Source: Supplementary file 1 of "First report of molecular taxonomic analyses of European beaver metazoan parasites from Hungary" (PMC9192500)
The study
The authors examine carcasses of wild European beavers (Castor fiber), trapped in four Hungarian counties in 2017-2021 and euthanised with permission, for worms and arthropod parasites. Carcasses were kept unfixed at 4 °C or frozen until autopsy. Parasites are identified by morphology and DNA sequencing.

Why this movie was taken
The file's own caption is uninformative, but the text cites the video where it discusses Schizocarpus fur mites collected from beaver ears, so it most likely shows ear material being examined for them. There is no stain or fluorescent marker. It appears to be a hand-held recording through a microscope eyepiece: the first frame has a round lit field on black, and the last is a blurred view of equipment outside that field. Single panel; no scale bar, clock, magnification or frame interval is given. The file contains many repeated frames (about 475 distinct of 5697). Which animal was filmed, and how it had been stored, is not stated.

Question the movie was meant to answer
Are mites visible on the examined material, and if so, how abundant are they, where do they sit and do they move?

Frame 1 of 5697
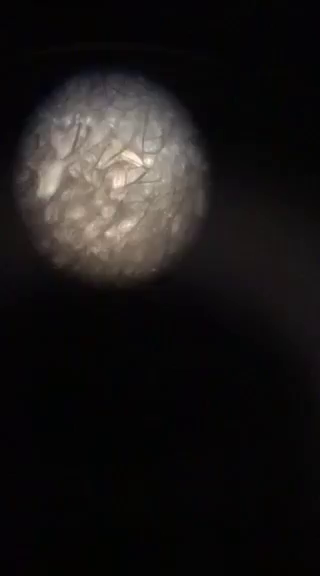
The system is probably the skin or loosened surface debris of a beaver's ear, together with the fur mites that may live on it. Beaver skin sheds keratinised flakes and carries hairs coated in sebum. From other work, Schizocarpus mites are specialists on beavers: their front legs are modified to clasp hair shafts, and they are thought to feed on skin secretions and debris, so they normally depend on the pelage for both anchorage and food. Several species can share one host, often favouring different body regions. The recording asks whether mites are present here, how densely, and whether they move. Movement would show that some outlived their host, which is plausible in a chilled carcass but less likely after freezing.

At this moment the material forms a pale, uneven bed of rounded and plate-like pieces, crossed by thin, dark, curved strands that are most likely hairs. The larger, angular bright pieces fit shed keratin or dried secretion. Some smaller oval bodies could be mites, but no legs, mouthparts or grip on a hair can be resolved, so neither identity nor abundance is settled. A single frame also cannot show whether anything is alive; the useful test will be whether individual bodies shift relative to neighbouring hairs and flakes, rather than with the whole view.

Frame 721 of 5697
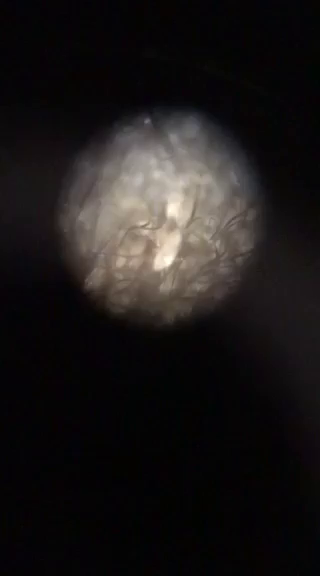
At least one body in the ear debris moves independently of everything around it, so some mites were probably alive. Early in the interval, a pale oval body beside a hair slides roughly half its length while the hairs, angular flakes and plate-like piece around it keep their spacing. After a brief loss of focus a body at the same spot swings about 60° in clear view: one end stays beside a hair while the other sweeps outward, until it lies crosswise and then foreshortened. Nothing else nearby shifts, so neither refocusing nor a tilted ear explains the turn.

This fits a Schizocarpus mite holding the hair with one end and working its hind body round. A loose flake tugged by that hair remains possible but less likely, since no legs are resolved. The mover is among the larger pale pieces, so my earlier assignment of large bright pieces to keratin was too broad.

By now a different area shows two bright elongated bodies end to end among curled hairs. Their contact could be chance, and abundance stays unsettled because most similar ovals show no clear independent movement.

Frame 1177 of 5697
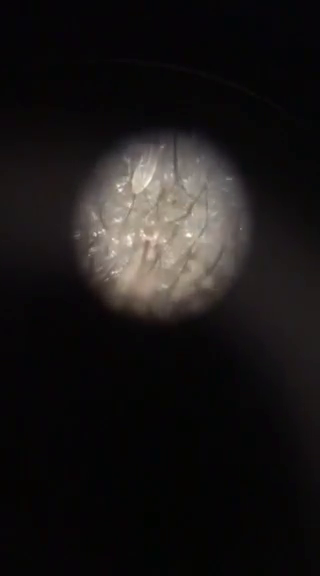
The ear surface now reads as intact skin: short hairs seem to emerge singly from a pale, finely scaled cornified layer. The earlier wording "ear debris" therefore looks wrong, at least for this region.

On it lies an elongated pale body, tapered at one end and with a small dark patch at the other, beside a short hair. The patch could be the sclerotised front of a Schizocarpus mite, where mouthparts and clasping legs sit, but neither is resolved. While skin and body stay in focus together, it keeps its place beside that hair. A mite at rest, a dead one or a lodged flake would all fit, and what is probably the same body later looks translucent and lengthwise streaked.

Before the view shifted, the two end-to-end bodies also stayed together, with a dark patch at their junction. Mating attachment, known in related fur mites, is possible but unproven. No new self-driven movement appears; candidates here are sparse, with much bare skin between.

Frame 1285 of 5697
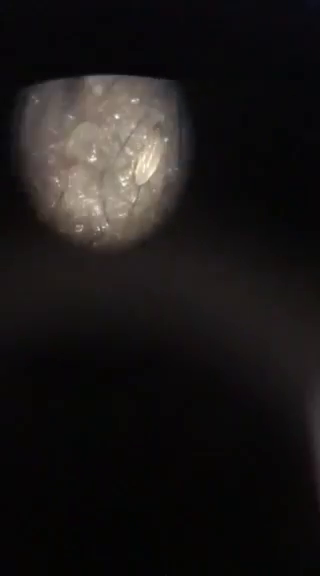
The strongest mite candidate stays at rest on the ear skin, with no sign that it walks, turns or releases its hold. The blunt tip opposite its dark patch remains beside the same fine hair, and its spacing from the neighbouring thick hair and skin glints holds while the whole view drifts. That would fit a quiescent or dead Schizocarpus mite, or a lodged flake or an egg case; stillness alone cannot separate them.

Its lengthwise bright streaks persist, so they probably follow real ridges or folds, perhaps in a mite's cuticle. Folding by drying after death is possible but a guess. The dark patch also keeps its place at the far end, so it could be the mite's front, though a hair follicle opening beneath it remains possible. No legs or clasping of a hair are resolved.

The newly exposed skin beside it has a rounded pale patch, more like a scale or skin bump than a mite. Candidates here remain sparse.

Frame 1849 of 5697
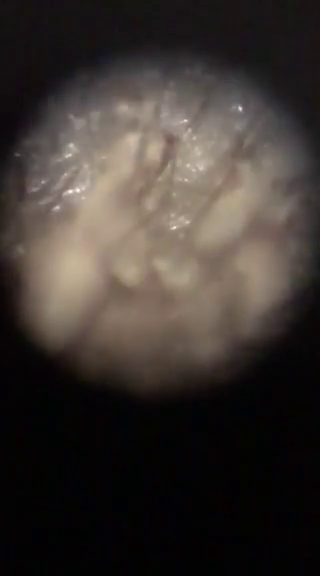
The streaked mite candidate still gives no sign of life, but the ear surface now shows a possible crowded patch. While it stays in view, the candidate keeps its blunt tip beside the fine hair and the dark patch at its far end. Its slight change of tilt comes with shifts in nearby hairs, so the skin was probably flexed or viewed from a new angle.

Just beyond it, a bright spot with paired dark strands gives way to a rounded, tan body or fold. It keeps its distance from the candidate, so this need not be a mite moving; a skin bump, hair base or dissecting tool would also fit.

The current area has several pale, elongated shapes lying roughly parallel to dark hairs. They could be Schizocarpus clasping hairs, which would make my "sparse" description true only of the previous patch. They lie outside the focal plane, however, so skin folds or flakes remain possible, and their movement cannot be judged.

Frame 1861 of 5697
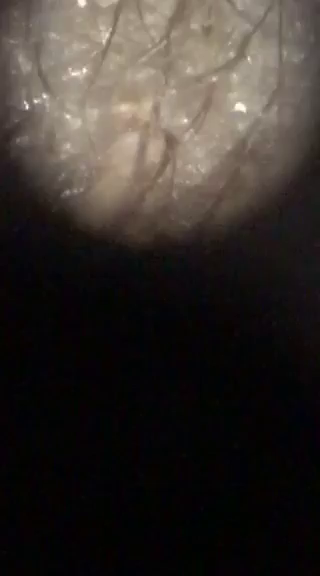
The most prominent pale shape in the possible crowded patch stays put beside its dark hairs, so no mite is seen leaving the patch. Its rounded end, the forked hair beside it and a bright skin glint keep their spacing, while the shapes farther along are lost only because the viewing field has shifted off them. The interval is too short to show that anything is dead.

Clearer focus shows an amber-tan patch just beyond the rounded end, with dark hairs crossing the pale surface. A Schizocarpus mite with a sclerotised front lying along the hairs would fit. But the pale outline ran into a long, blurred ridge a moment ago, which favours a skin fold with dried secretion or a hair base at its end. No legs or grip are resolved.

The finely scaled skin around it carries well-spaced hairs and no other convincing mite, so crowding remains unsupported.

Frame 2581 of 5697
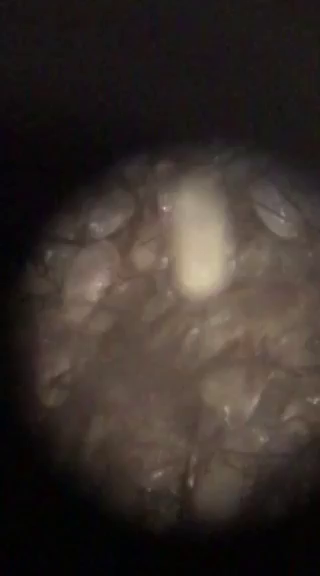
The streaked candidate stays fixed to the ear skin while in focus, which again gives no evidence that it is alive. Its position beside the thick hair holds, and its small changes of tilt go back and forth, as flexing skin or a changing view would produce. The brown end joins the pale body and looks like an arch, then a narrow neck, then a cap. That would fit the sclerotised front of a Schizocarpus mite, but no legs are resolved. A dark hair continues from the opposite tip, so I should have considered a keratin sleeve around a hair, with the brown end marking its follicle.

After focus is lost, a different, hairier area shows many translucent ovals lodged among hairs, some with a hair crossing them. These may be crowded mites, making "sparse" true only of the barer skin, though flakes remain possible. A larger, opaque, blunt rod lies out of focus among them and could be a tool tip or another organism. Movement here cannot yet be judged.

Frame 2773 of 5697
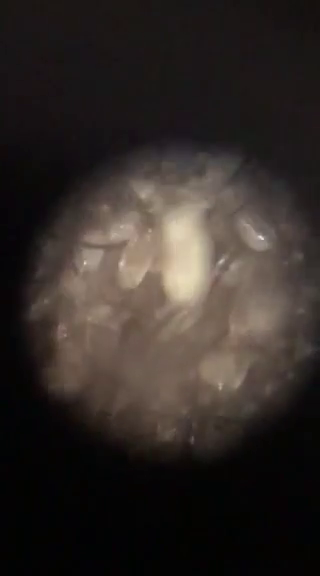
Opaque, cream-coloured bodies now seem to move among the translucent ovals, the strongest hint of life since the early sliding body. One emerges near the blunt rod's free end, between ovals and hairs that hold their arrangement. It sharpens, then blurs into a pale bulge. Another blurred one shows later on the opposite side and is gone by the end. Animals climbing among the hairs would explain this, though changing focus and viewing angle could contribute.

The rod itself now shows both ends and a slight waist, so it is a discrete body and my suggestion of a tool tip looks wrong. It lies closer to the oval beside it, but if it sits above the skin, a tilted view would do the same. It could be a Schizocarpus mite or an insect larva; no legs or segments are resolved. The ovals themselves show no clear independent movement, so they may be flakes, empty cases or resting mites, and should not be counted as live mites.

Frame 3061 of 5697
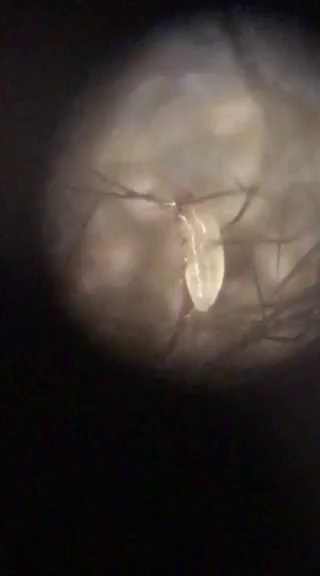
The rod now looks like a mite candidate held up in the fur, its brown end where several hairs meet. As it sharpens, the ovals around it blur, placing it above the skin. It is tapered, pale and lengthwise streaked, much like the earlier candidate. This would fit a Schizocarpus gripping hair with its sclerotised front while its soft hind body hangs free, close to sebum on the shafts. No legs or segments are resolved, and a keratin sleeve or flake snagged on hairs remains possible.

The body keeps its place against the crossing hairs, with no walking or release. Tiny glints at its brown end shift, but changing focus and lighting could cause that, so leg or mouthpart movement is unproven. My earlier "strongest hint of life" now looks overstated, because bodies above the skin can turn opaque and cream-coloured, appear or vanish as focus changes. A firm hold needs no live muscle, so life stays undecided.

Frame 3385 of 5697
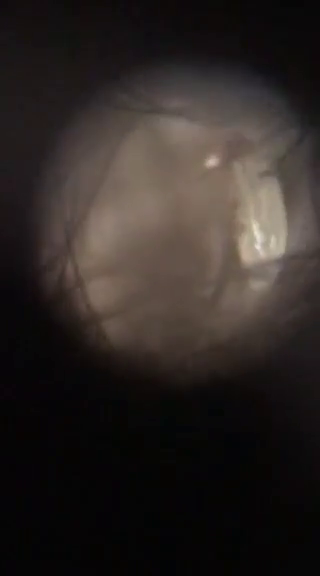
The mite candidate keeps its attachment in the fur. Its brown end stays at the meeting point of the same hairs while the pale body tilts and shows a broader face, and the whole group shifts against the deeper skin. Body and hairs shift largely together, so a flexed or re-angled ear explains this better than walking; slight bending by a live mite cannot be excluded.

The free end changes from tapered to squarish, but a dark hair comes to lie across it and a pale tip persists beyond. This is probably partial covering by the hair, not contraction or loss of the end, although a real boundary between body regions is possible. The bright lengthwise lines shorten and gather near that end as it tilts, so I was too ready to read such streaks as ridges; some are probably reflections from a glossy cuticle or keratin surface. Small bumps along one margin could be legs or debris. Neither identity nor life is settled.

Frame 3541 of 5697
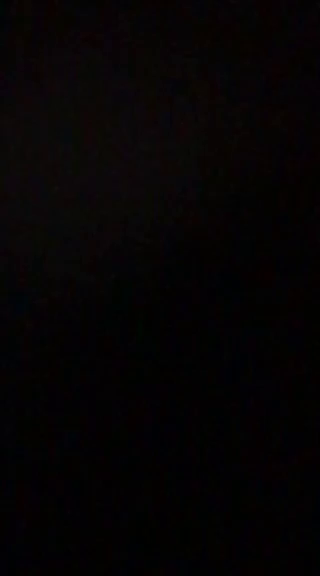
The mite candidate passes out of sight without any sign that it let go of the hair. As the lit field slides away, the crossing hairs and the skin glint beside the candidate keep their spacing, so the ear itself was still and the edge of the view simply cut the body off. Its last visible state is therefore attachment, probably passive or by a clasp on the hairs, with life and identity unresolved.

The strip of ear skin briefly exposed on the far side of the crossing hairs is pale and softly folded, with a few fine hairs and no convincing mite. Candidates thus remain few here, though small or translucent mites could be missed at this focus. A pale streak that brightens beside the hair crossing is probably a skin fold catching light.

After that the frames go almost black because the view has left the eyepiece, so they say nothing about mite abundance or movement.

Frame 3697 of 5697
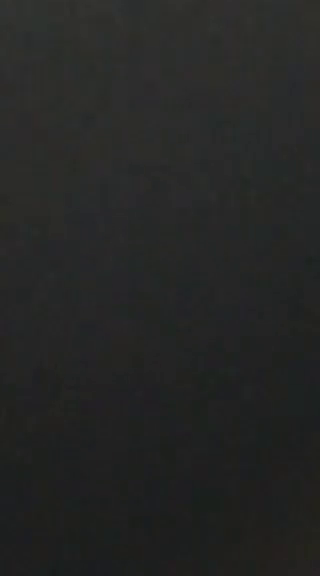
The ear and its possible mites stay out of view throughout this interval, so the system shows nothing new about where mites sit, how many there are, or whether they move. The view goes from near-black through a diffuse warm glow to an even, featureless grey, with no hair, skin scale or body in it. The glow could be light passing through the operator's finger or a blurred view of the surroundings, so it should not be read as blood or inflamed ear skin.

The biological picture therefore rests where it was: a few candidates held among hairs or on the skin, none with resolved legs, and only the early sliding body as a sign of life. The gap also breaks continuity, so any body seen later cannot be assumed to be the same one, and a changed position would not count as walking.

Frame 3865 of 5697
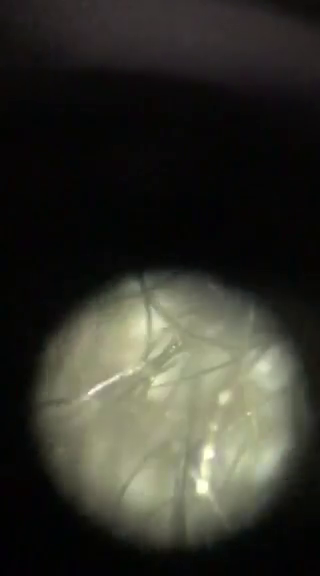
The ear returns to view only at the end of this interval, as pale skin with hairs crossing above it, and no body on it can yet be called a mite. One hair seems to carry a row of separate bright, angular spots. They could be sebum beads, keratin flakes or glare from a wet or greasy shaft. Small mites or eggs fixed to the hair would also fit, since related fur mites glue eggs to shafts, but no outline, leg or attachment is resolved.

Nearby, a glossy strand meets a dark, forked cluster dotted with glints. This is probably several hairs stuck together by secretion, though a mite's sclerotised front gripping them is possible. The pale patches between hairs are blurred and may be deeper skin.

The earlier streaked candidate is not recognisable here, so its fate is unknown. With a single clear view after the gap, neither movement nor abundance can be judged.

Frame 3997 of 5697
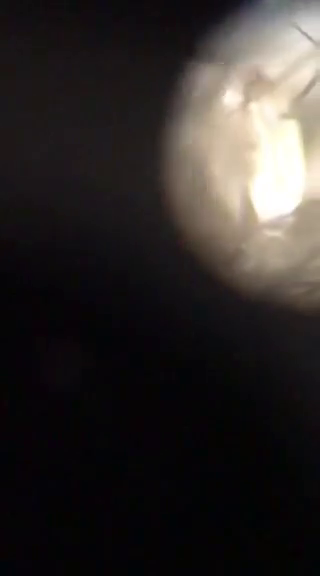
A pale mite candidate is again lodged among the hairs, and it is probably the one seen before the view was lost. It has the same surroundings: a brown end where hairs meet, a skin glint beside that end, and a small pale tip beyond a dark band at the free end. The match is likely but not proven. If it holds, the body kept its place through the gap, as a Schizocarpus clasping hairs or a snagged keratin flake would.

The body does not walk, turn or let go: its spacing from the glint and the neighbouring dark hair holds whenever they are visible together. Its apparent broadening is glare and cropping by the edge of the view, because lengthwise streaks return when the glare falls. Such strong reflection fits glossy cuticle or keratin equally well.

The skin beside it carries crossing hairs but no convincing mite, so candidates remain few here. No legs are resolved, leaving life and identity open.

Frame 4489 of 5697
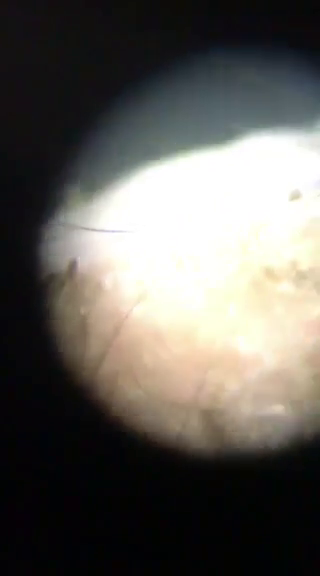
The candidate still holds its place in the fur, and its clearest views yet make its identity less certain. Its red-brown, lumpy end stays at the same hair crossing and glint while the pale, gently curved body neither bends nor walks; when the view slides off, body and hair shift together. The body now runs smoothly to a tapered, duller tip, so the earlier squarish end was cover or glare, not a boundary between body regions.

A Schizocarpus gripping with its front end would still fit, and small bumps along one margin could be legs or sebum. But a smooth, apparently legless body also suggests an insect egg stuck to hair by dried secretion, plausible on a carcass; I should have raised that earlier. Without a scale, size cannot decide.

The hairier skin beside it shows flakes but no convincing mite. The view ends on what is probably the ear's margin, pinkish with dark specks that could be crust, follicle openings or mites. They are too blurred and glare-washed to count.

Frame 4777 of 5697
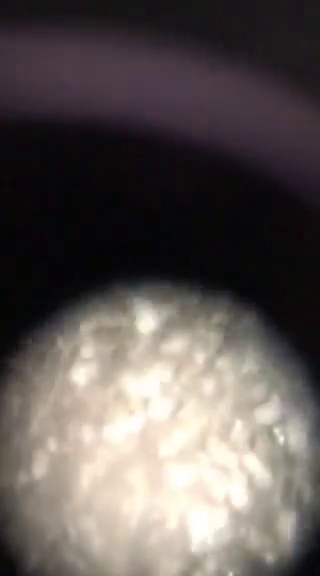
The ear shows two contrasting surfaces here: nearly bare skin, then a bed of tightly packed pale ovals that is the best case yet for a local mite crowd. On the bare skin, fine hairs emerge singly or in small groups and no convincing mite lies between most of them. At its edge a thick upright hair and a forked pair repeat the pattern beside the old streaked candidate, so this is probably the same face of the ear. A brown spot keeps its place where curved hairs meet, with no pale body clearly attached, so it is probably a follicle mouth or crust. That weakens my use of a brown end as a sign of a mite's front. One of the margin's dark specks also seems to end a dark strand, favouring hair over mites.

The final ovals are similar in size, variously oriented and clustered, resembling the opening bed. They could be Schizocarpus massed where debris and secretion collect, but flakes or blurred wet glints would also fit. The abrupt switch means a new area or focus, not mites gathering in front of us. No legs are resolved, and movement cannot be judged.

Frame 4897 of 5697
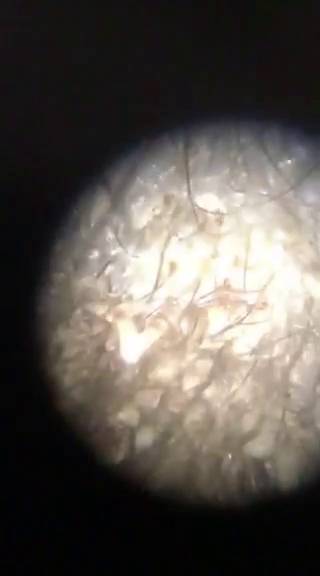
At least one brown-ended body in the packed area now seems to swing while holding a hair, the best sign of life since the early sliding body. Its knobbly brown end sits at a hair's curved tip, and the pale body beside it turns from a narrow sliver into a broad, lengthwise-streaked form. Late in the interval the brown end shifts to the hair's other side and the pale body becomes short and rounded, while neighbouring dark spots and reddish knobs keep their spacing. A Schizocarpus mite pivoting on its clasping front legs would fit. A loose flake or the springy hair being disturbed could also do this, since no legs are resolved.

This revives the brown end as a mite cue, which I had discounted, and makes a glued insect egg less likely here. Several neighbours also pair amber or reddish parts with pale ones, supporting a local crowd. Yet sharper focus shows many supposed ovals to be angular, so much of the bed may be keratin flakes, and most pieces show no independent movement.

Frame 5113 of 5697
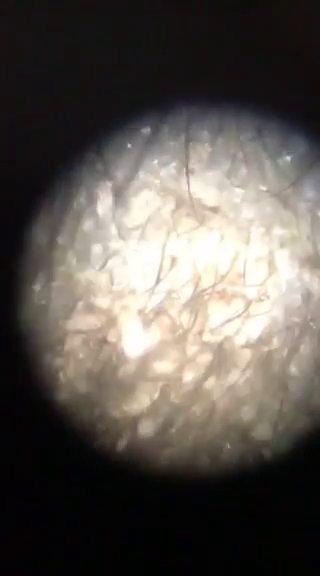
The brown-ended body keeps working at its hair, which makes a live mite the best explanation. Its pale part first lies across the hair, then swings until it lies within about 15° of the shaft, and then turns back to about 30° while the surrounding hairs and reddish knobs stay fixed and sharp. A Schizocarpus mite clasping the shaft could pivot its hind body this way; a snagged flake would not readily reverse on a still hair. The hair's fine looped tip fades from view whenever the deeper skin comes into focus and returns when it blurs, so the hair is not being straightened. No legs are resolved.

The hairs also place this crowd. The upright hair and the forked pair beside it match those around the old streaked candidate, so this is probably the skin that was bare except for that one body. Pale bodies now lie on both sides of the hair. If the brown-ended one on the candidate's side is the same individual, it has shifted about one body length and turned. Mites wandering in from the neighbouring crowd would explain this, although the ear was out of view for part of the gap and handling could have shifted loose pieces.

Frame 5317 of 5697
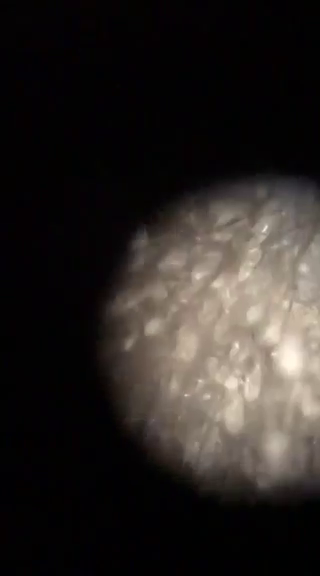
The packed bed again looks like a possible mite crowd, but nothing here shows fresh self-driven movement. Before the view slides away, a pale oval lies beside a forked hair and keeps almost the same spacing from a short, knob-tipped hair nearby. It looks shorter and more amber late on, without travelling, so changing light or focus is likelier than contraction. A resting Schizocarpus mite would fit, as would a flake or an egg.

After the view nearly leaves the ear, probably the same crowd returns: the bright body below the active mite's patch is back as a blunt rod at a brown junction, before the view shifts to its neighbours. Many smooth, similar-sized ovals lie around it, several with bright rims and a few in a row along what may be a hair. That uniformity favours mites or eggs over irregular flakes, though softer focus also rounds edges. The active brown-ended body cannot be made out at this focus. With no legs resolved, neither a count nor live movement can be claimed.

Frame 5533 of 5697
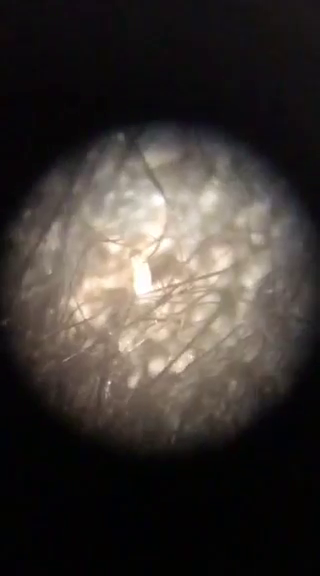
The ear is showing its depth rather than new mite movement: the pale ovals lie down among the hair bases, beneath a canopy of longer hairs. As focus rises, the ovals sharpen first, then blur while the hairs crossing above them come clear. That is where fur mites could hold shafts close to secretion and skin flakes, though eggs and keratin could collect there too. The ovals keep their arrangement, so no walking is seen.

A blunt, opaque rod stays attached at a brown junction between two pale lobes, below a glossy, rounded bulge that may be wet skin or secretion. A dark hair runs down one flank of the bulge, fine hairs spread from the junction, and more hairs cross below the rod's tip. The lower body of the early end-to-end pair and the later hair-held candidate had much the same surroundings, so all three are probably one body that has kept its hold while others turned. Such long stillness suits a resting or dead mite, or something stuck fast. It is roughly twice as long as most ovals, so those may be smaller stages, other mites or flakes; an insect egg or larva is still possible for the rod. No legs are resolved.

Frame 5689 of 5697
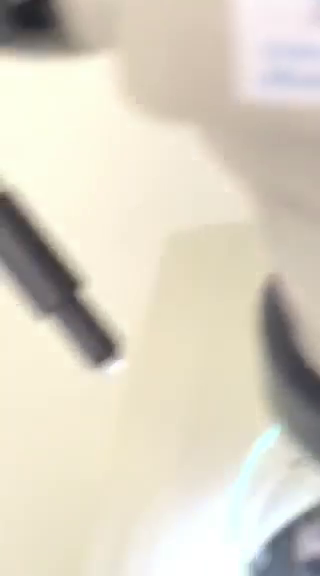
The patch of ear skin that once held a single streaked body now carries a cluster of mite candidates, which points to mites moving over the skin during the recording. The same upright hair and forked pair stand here, but at least three cream-coloured, elongated bodies, some with brown tips, lie around the upright hair, with more below. The one on the old candidate's side lies more nearly crosswise than when last seen clearly, turned by roughly 30°. They match the rod in form, so they are probably the same kind of animal; scattered pieces moved by handling remain possible, and insect eggs would not shift by themselves.

The upright hair first seems looped, with a bright, glinting mass near it, and then looks straight. Its fine tip lies above the skin, so it is lost as focus drops to the skin; no release of the hair is shown. Once the skin is sharp, every body keeps its place. One lies end to end with another, which does not prove mating.

The view then leaves the ear. Overall, mites are probably present, locally crowded, and at least a few are alive, but without resolved legs neither species nor number is established.

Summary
The system is a dead beaver's ear skin and the fur mites it probably still carries. From other work, Schizocarpus clasps hair shafts with modified front legs and probably feeds on skin secretions and debris, so hair bases should offer both grip and food. Pale ovals lie among hairs in the opening bed (frame 1); before frame 721 one slides about half its length, and a body at that spot then swings about 60° beside a hair while its surroundings stay fixed. A neighbouring patch of finely scaled skin carries one streaked, motionless body and little else (about 1011-2401). A brown-ended body hangs from a hair crossing (about 2901-4351, with a dark gap at about 3481-3840). In the packed bed (from 4751) a brown-ended body swings back and forth at a hair (about 4821-5091). The hairs show that this is probably the once-bare patch, now with several bodies on it (about 4821-5113 and 5581-5661).

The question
The movie answers it partly. Mites are probably visible, although no legs or mouthparts are resolved, so flakes, eggs or larvae cannot be excluded for any single body. Their presence is expected: in a Swedish survey every beaver ear examined carried Schizocarpus, averaging about 270 mites per animal for both ears (PMC8176557). Abundance looks patchy and changes: candidates crowd the hairier areas, while one patch of barer skin goes from one body to at least three. No count is reliable. They sit mainly among hair bases, some apparently held to shafts. Movement is supported by the early slide and turn, by the later swing, and by the altered occupancy of the same patch; most candidates stay still while watched. The apparent straightening of a looped hair is a focus effect. Frame 1861 shows a pale shape that may be only a skin fold, and frames 3541 and 5689 show no ear.

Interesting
First, the same skin gains bodies (about 1011-2401 against 4821-5661), and the streaked body there seems to have shifted by about its own length and turned. Mites may wander from the adjoining crowd, perhaps disturbed by lamp heat or by handling. Confidence is moderate that it is the same skin and low for the cause. Filming one untouched patch at fixed focus, with and without a cold lamp, would test it.

Second, a body swings around a hair and back without leaving it (4821-5091), much like the turn before frame 721. A live mite may keep its clasp while its hind body moves. Confidence is moderate. Higher magnification, then collecting and mounting the same body, would separate this from a flake.

Third, one rod-like body probably keeps the same hold from about frame 721 to 5661 while others move. It could be a dead or resting mite still clasping, or an egg or flake stuck fast; its early end-to-end contact with another body could be mating attachment or chance. Confidence is low. Teasing it off the hair to look for legs, sex and stage would settle it.

